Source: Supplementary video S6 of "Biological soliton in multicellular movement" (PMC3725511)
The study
The authors film the cellular slime mould Dictyostelium discoideum on agar after it has eaten its bacterial food (Klebsiella aerogenes) and starts to starve. They compare wild-type cells with mutants, and test what cAMP signalling and cell-cell adhesion do in collective cell movement.

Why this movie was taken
It is one of three movies (S5-S7) of null mutants in cAMP signalling genes: carA (cAMP receptor), gpaB (trimeric G protein alpha subunit, spelled gbpB in the legend) and acaA (adenylyl cyclase). By order, this one should be gpaB-null; the numbering inside the legend is inconsistent, so the exact genotype is not fully certain. Single low-magnification view of the plate surface, apparently by stereomicroscope, with no fluorescent marker; the blue tint does not report a molecule. Time-lapse after bacterial exhaustion, apparently 36 h compressed to 36 s (361 frames, so about 6 min per frame). The paper's methods give 21 °C. No clock or scale bar is printed.

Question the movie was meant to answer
How does the surface of the starving mutant cell layer change over time, and does any multicellular organisation or collective movement appear or not?

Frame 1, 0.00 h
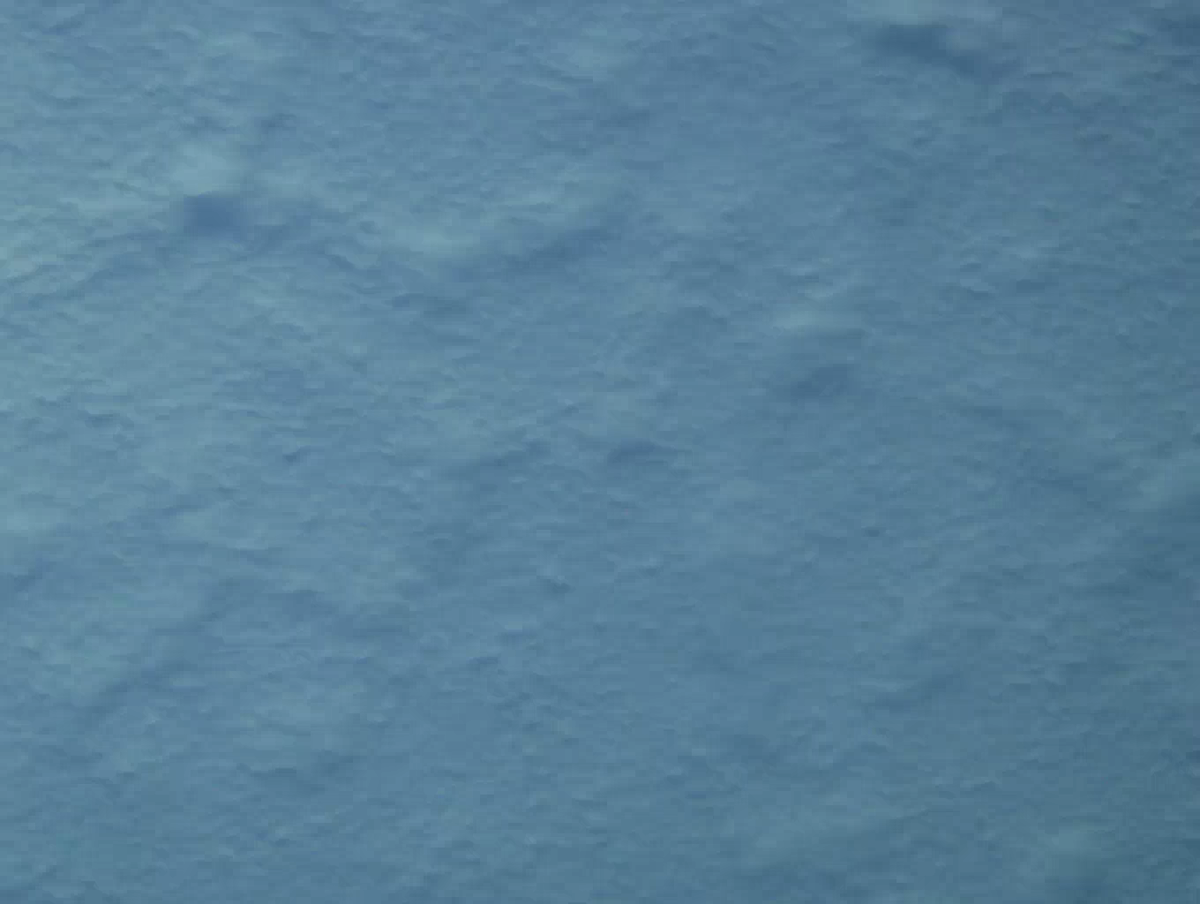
The system is a dense lawn of Dictyostelium amoebae on agar that have just eaten their Klebsiella and are beginning to starve. In wild-type cells, starvation switches on genes for cAMP signalling and cell-cell adhesion. Extracellular cAMP binds the receptor cAR1 (carA), which activates a G protein containing Gα2 (gpaB). This steers actin-driven crawling up the cAMP gradient and also stimulates adenylyl cyclase (acaA), so each cell makes and secretes more cAMP. The relay spreads as waves, and cells gather into streams, mounds and finally fruiting bodies, typically within about a day.

Here one link is missing, most likely Gα2, though the genotype is not fully certain. Such cells should be able to crawl and sense starvation but not to relay or chemotax to cAMP. The movie therefore asks whether any collective order can arise without that pathway, for instance through adhesion and contact between neighbours.

At the start the cells form a continuous carpet, with no streams, mounds or aggregation centres. Surface relief gives the contrast: the fine roughness probably reflects small clusters or uneven packing of cells, and the few broad hollows and swells may come from the agar or uneven feeding. A single frame cannot show whether the cells are moving.

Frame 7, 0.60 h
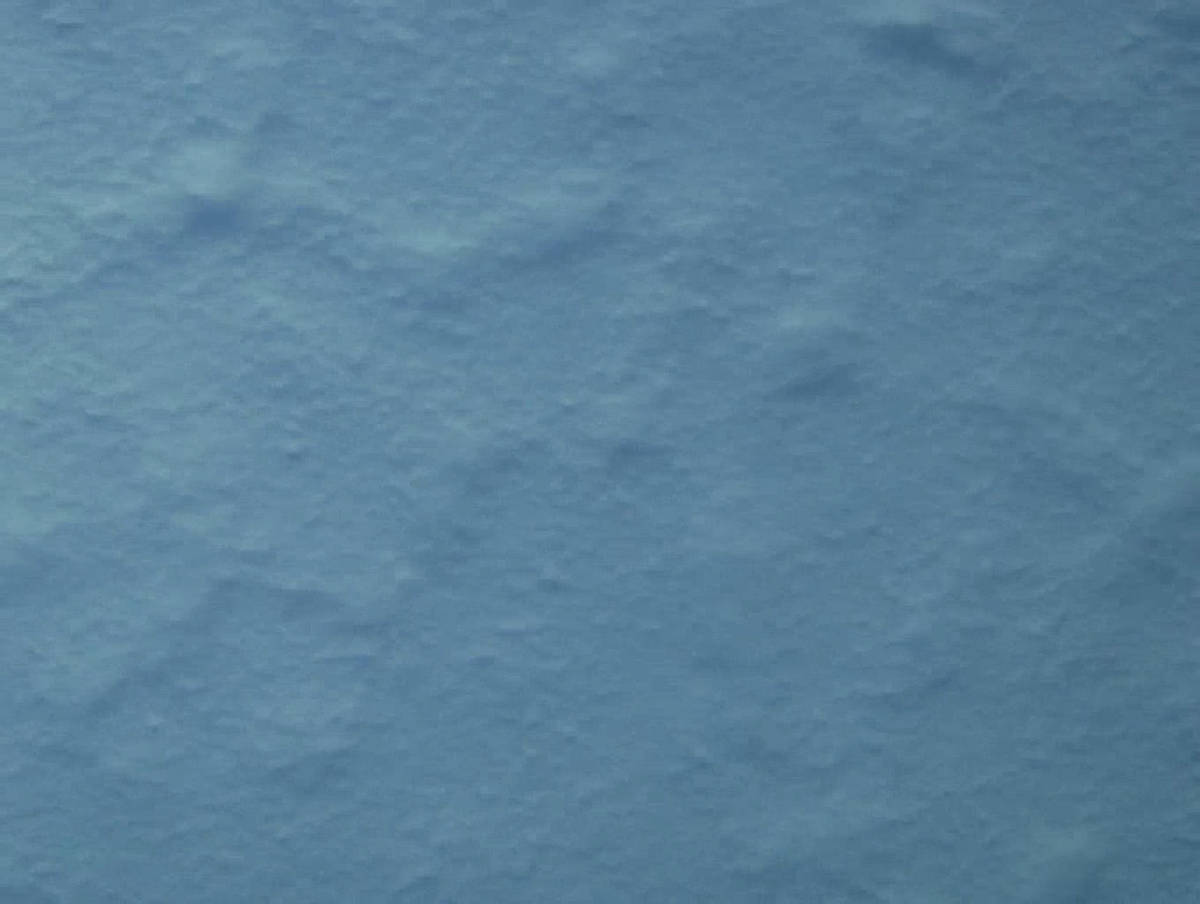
The starving cells stay as an unorganised carpet over this first half hour or so, while its finest relief is slowly reworked. The broad hollows and swells keep their places and outlines, but the small bumps between them change step by step, with no shared direction and no clusters growing. Bare agar late in the paper's wild-type movie, compressed in the same way, changes far less over a similar time, so this is more than a video effect. It would fit amoebae crawling and jostling locally so that their movements cancel out, though single cells are not resolved. The fixed hollows favour the idea that they belong to the agar or to uneven feeding rather than to cells gathering.

The lack of streams does not yet reveal the mutant defect. Wild-type cells also need hours of starvation to build up the cAMP receptors, adenylyl cyclase and adhesion proteins used in aggregation, and in the paper's wild-type movie they too look quiet this early.

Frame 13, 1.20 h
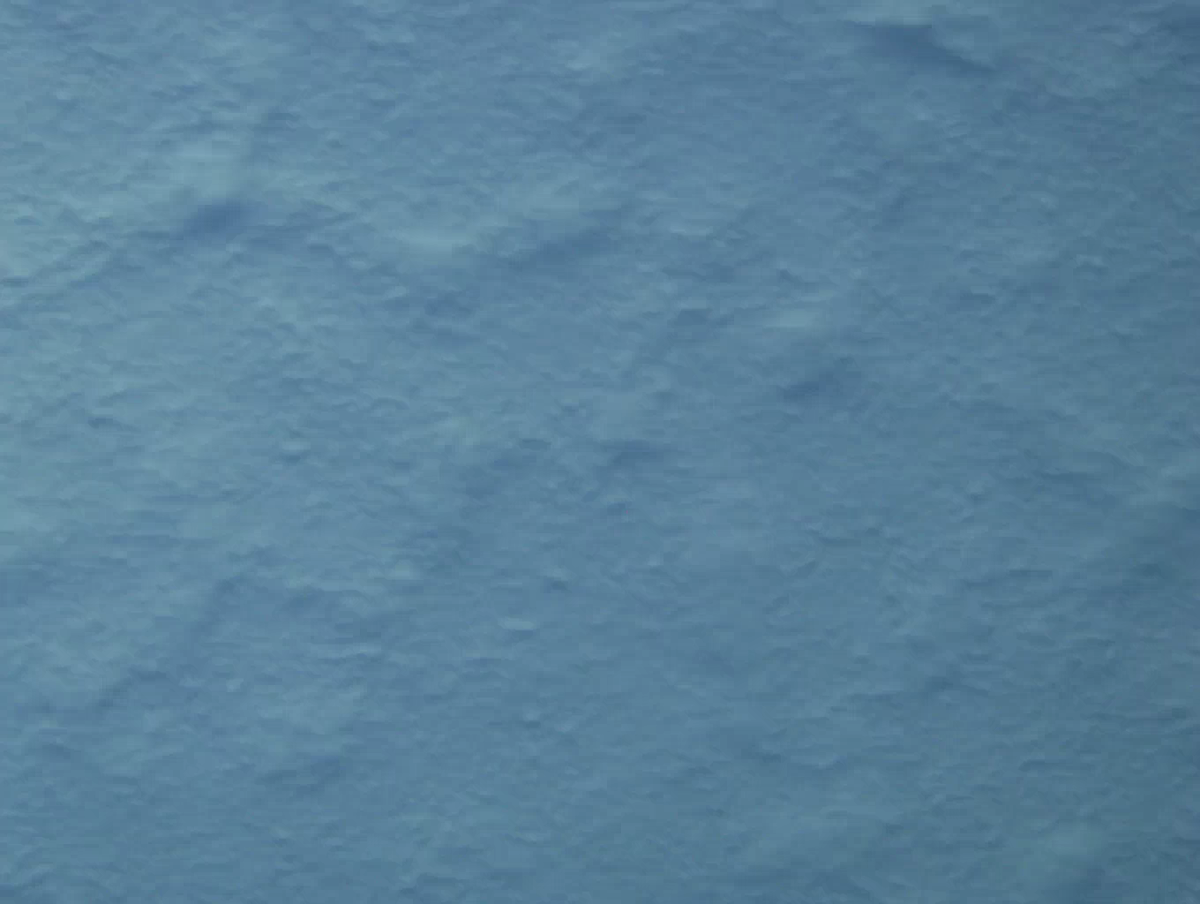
The starving layer remains an unorganised carpet: over these 36 minutes no clusters, streams or travelling bands of cells appear, and the broad hollows and swells hold their positions. The fine roughness keeps changing little by little throughout, as a layer of locally crawling cells would make it do. In the last frame it also sharpens across the whole field at once. Crawling cells would remodel the surface gradually, so this jump is more likely a refresh of the video compression than a burst of motility.

Underneath, the cells are probably still using up their last food and only beginning the starvation programme. In wild-type cells, the first hours are spent on changes in gene expression, before cAMP relay and strong cell-cell adhesion can organise movement, and the paper's wild-type layer shows no streams at this age either. This quiet surface therefore still cannot separate a block in cAMP signalling from normal early starvation.

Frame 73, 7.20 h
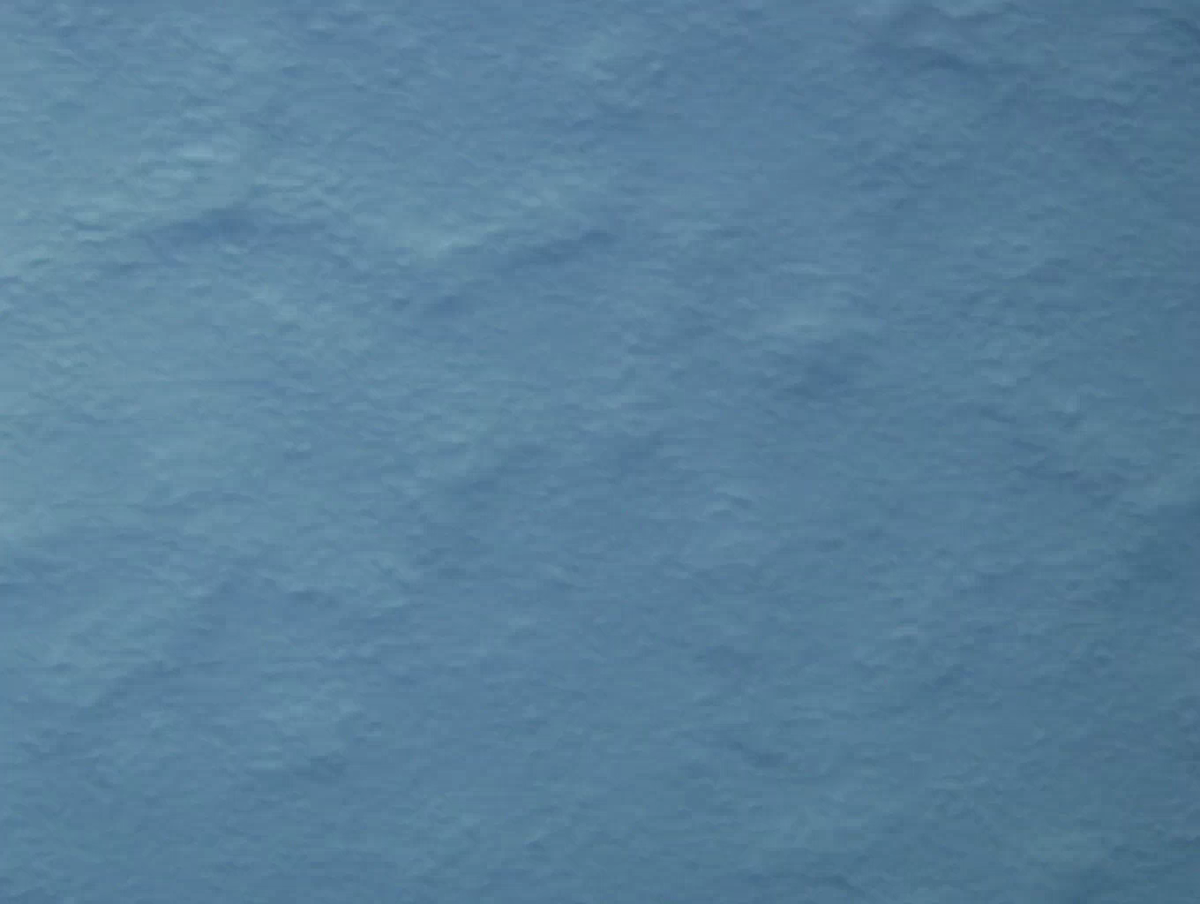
The starving cells have slowly reshaped their carpet without gathering. The hollows keep roughly their places, but several have become shallower or changed outline: the deepest one has lost about half its contrast and is now a broader, flatter trough, and others near the centre have nearly faded. Most of the deepest hollow's change came before 6 h, while the rest of the layer has levelled gradually, losing about a quarter of its medium-sized relief. Undirected crawling that spreads cells from thick to thin places could produce it, though drying or settling of the agar could too. My earlier view that the hollows belong to the agar or to uneven feeding is therefore less secure.

No streams, mounds or centres have formed. In the paper's wild-type movie, cells stream within about 3 h of the start of filming and have left bare agar between thick streams by 7 h, so this absence already fits a block in cAMP signalling, although a slow start is still possible. Wild-type cAMP waves recur about every 6 min (PMC10865387), close to the frame interval, so the lasting absence of streams is better evidence than the lack of visible waves.

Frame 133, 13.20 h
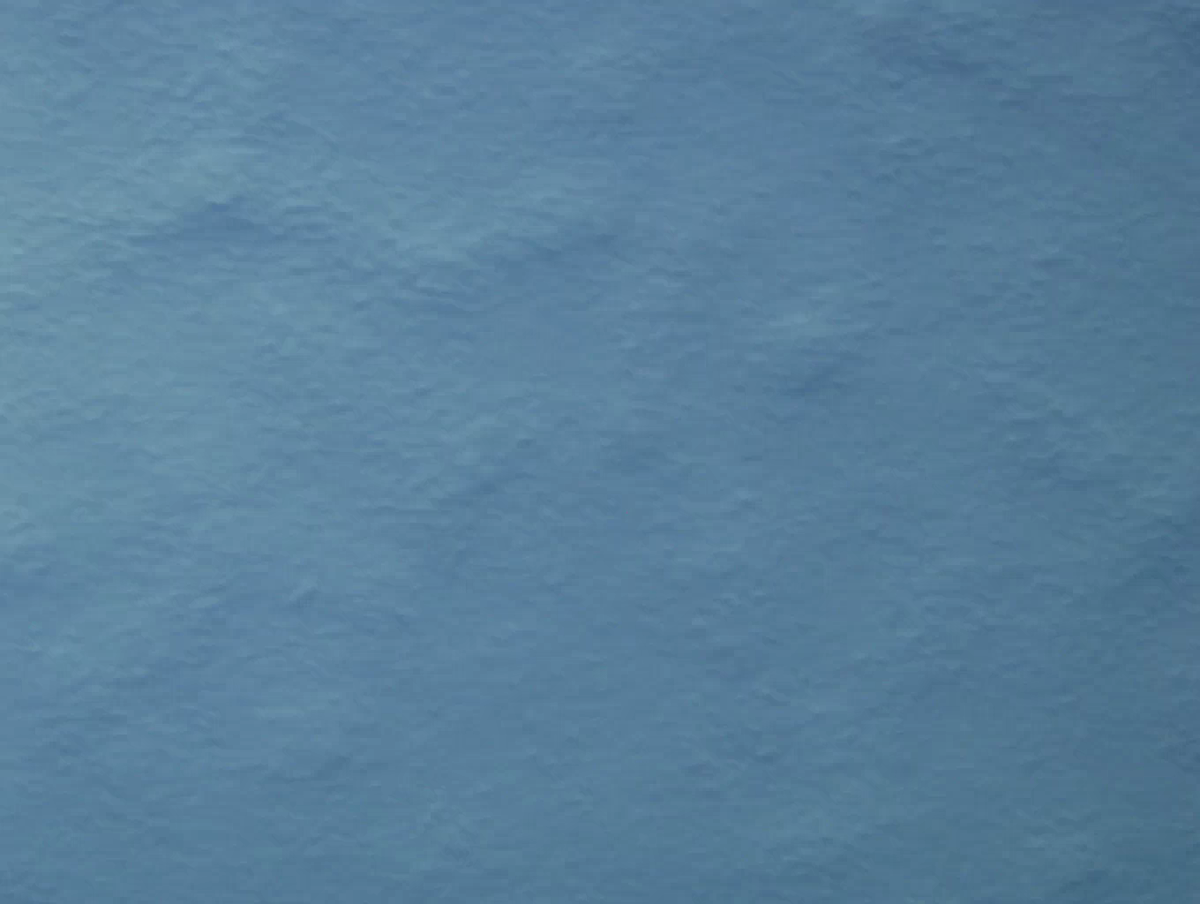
The starving cells still have not gathered, and by 13 h this is hard to explain as a slow start. In the paper's wild-type movie, cells have by now passed through mounds to slug-like fingers, yet this layer has no centres, streams or raised mounds. That fits a broken cAMP relay and chemotaxis pathway: without Gα2, cAMP bound to its receptors should neither steer crawling nor trigger more cAMP release. If adhesion or contact between cells remains, it has not produced visible collective order on its own.

The carpet has instead gone on levelling, losing about a fifth of its fine and medium relief since 7.2 h, while the main troughs stay in place and the deepest keeps nearly the same contrast. Undirected crawling that evens out the layer could do this, but so could drying or slow settling. The brief sharpening of the whole field at once looks like video compression, not a cAMP wave, which would travel across the cells.

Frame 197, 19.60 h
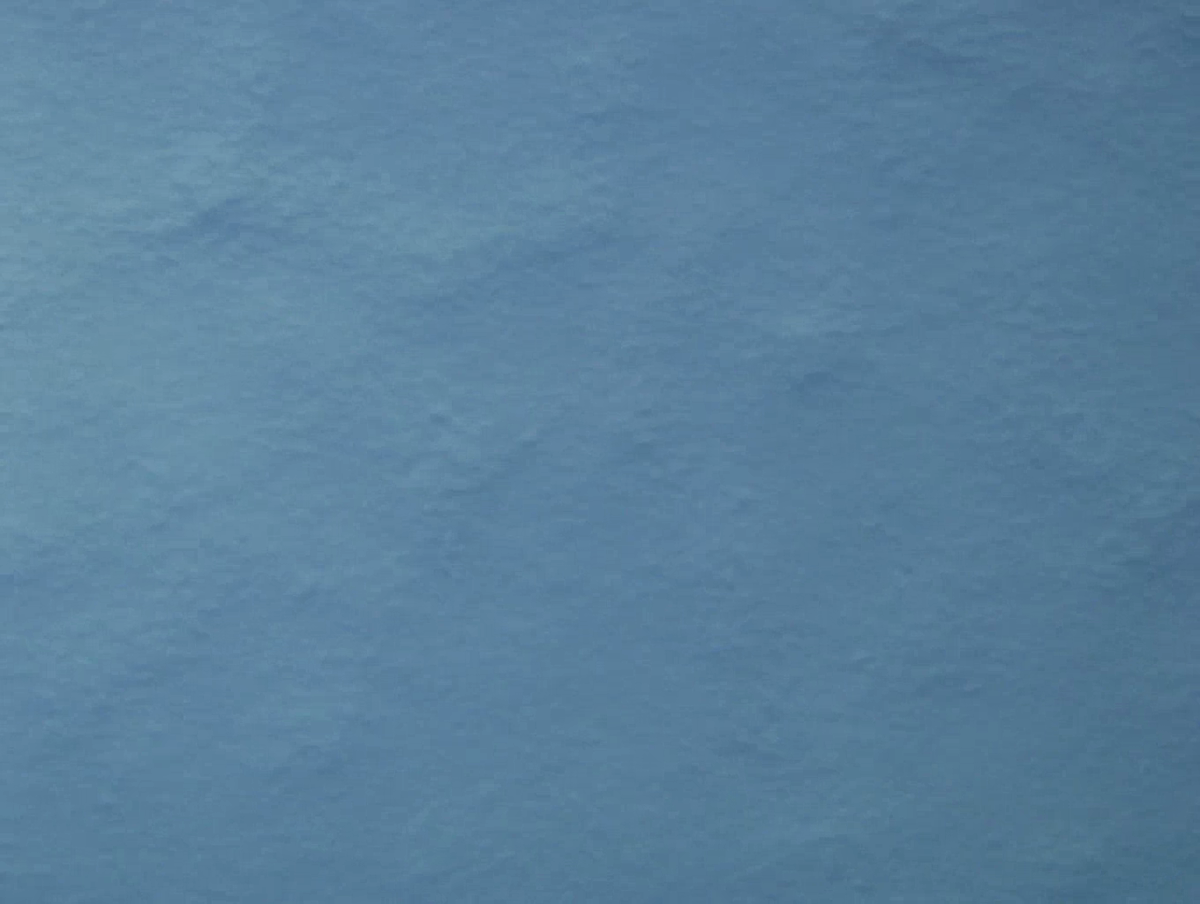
The starving cells remain a flat carpet at nearly 20 h, when the paper's wild-type layer has already raised fruiting bodies. With no centre, stream or mound anywhere in view, a lasting block is now much more likely than a delay. Losing Gα2 could block gathering twice over: cells cannot relay or follow cAMP, and in other work cAMP pulses also boost aggregation genes, including those for the adhesion proteins csA and TgrB1/TgrC1 (PMC5055082). The lack of order therefore does not show that normal adhesion is insufficient by itself, because these cells may never become fully adhesive.

The layer has flattened further, with a fainter main hollow and softer fine relief, probably through slow undirected crawling, drying or settling. Sudden whole-field refreshes recur about every 1.2 h, including at 19.2 h, which strengthens the compression explanation and argues against a biological rhythm.

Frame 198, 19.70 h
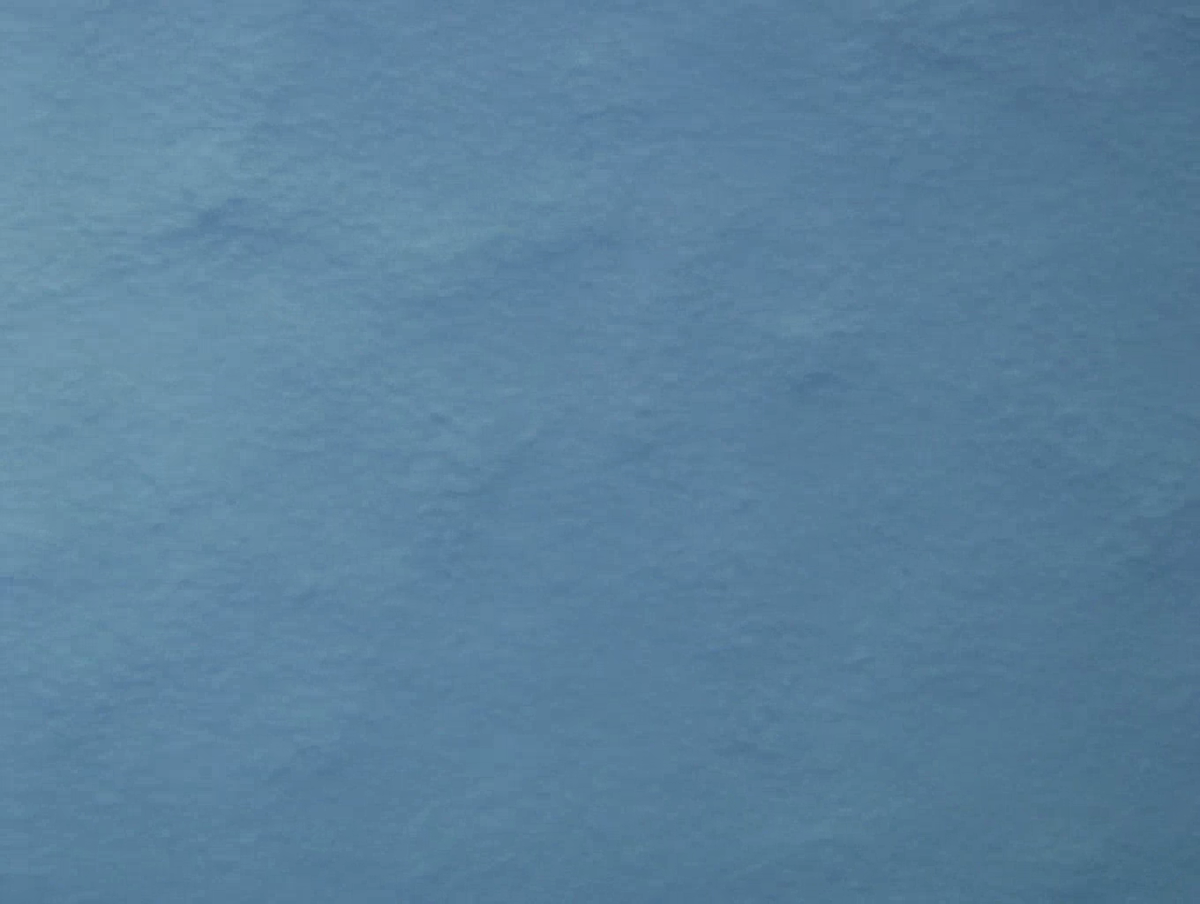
The starving cells did not visibly reorganise in these six minutes. The remaining hollows keep their places and outlines, and no centre, stream or mound has begun to form. The fine roughness shifts somewhat more than between most neighbouring frames, but the field also brightens by about 1% in this one step, unevenly and most on the lit side, so a small change in lighting explains it better than a burst of movement. The shifts have no common direction.

This does not mean that the cells are immobile. In other work, starved amoebae crawl roughly 5–15 µm per minute, so each could have moved several cell lengths in this interval. If neighbours crawl in unrelated directions, as expected when cAMP cannot steer them, cells would swap places while the layer kept its shape. This stillness is therefore evidence against strong collective flow, and over six minutes it cannot tell undirected crawling from cells that have stopped.

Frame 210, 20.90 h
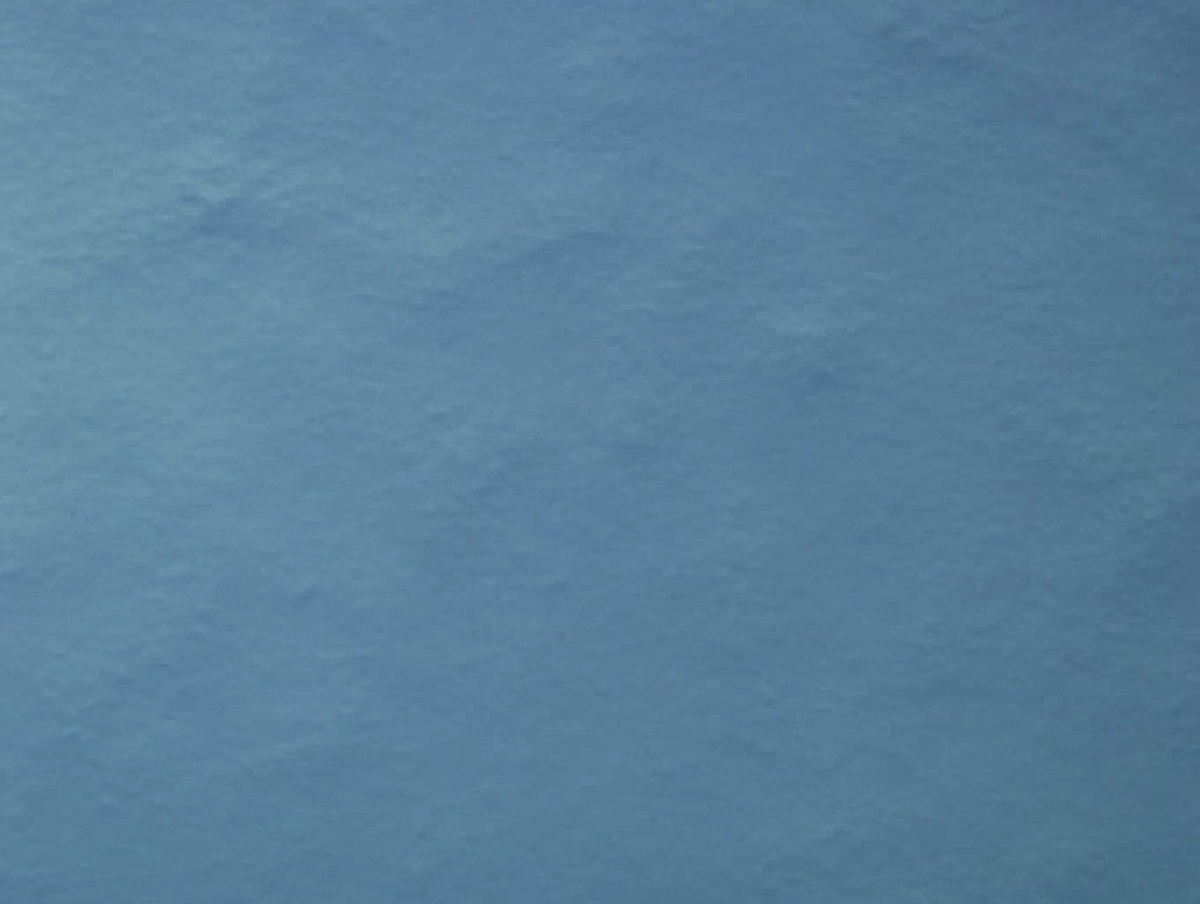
The starving cells show no gathering over these 72 minutes. The three main hollows persist with nearly the same outlines, and most small bumps between them come and go without growing or joining. One small group just beside the uppermost hollow has begun to hold its place and stand out slightly while the surrounding relief fades, but it draws in no neighbours, so nothing is acting as an aggregation centre. By 20.9 h the fine relief no longer matches its earlier pattern in detail. A video refresh falls within this interval, but the relief also changes steadily between refreshes, as neighbours changing places would make it do; single cells are not resolved.

In wild-type layers, a small group of cells releasing cAMP pulses can recruit thousands of neighbours, because each cell that senses a pulse passes it on. Without Gα2, a chance cluster should gain no such amplification, and its neighbours should not turn toward it. That would explain why the small irregularities stay small. Meanwhile the cells are probably living on their own reserves through autophagy, which these frames cannot show.

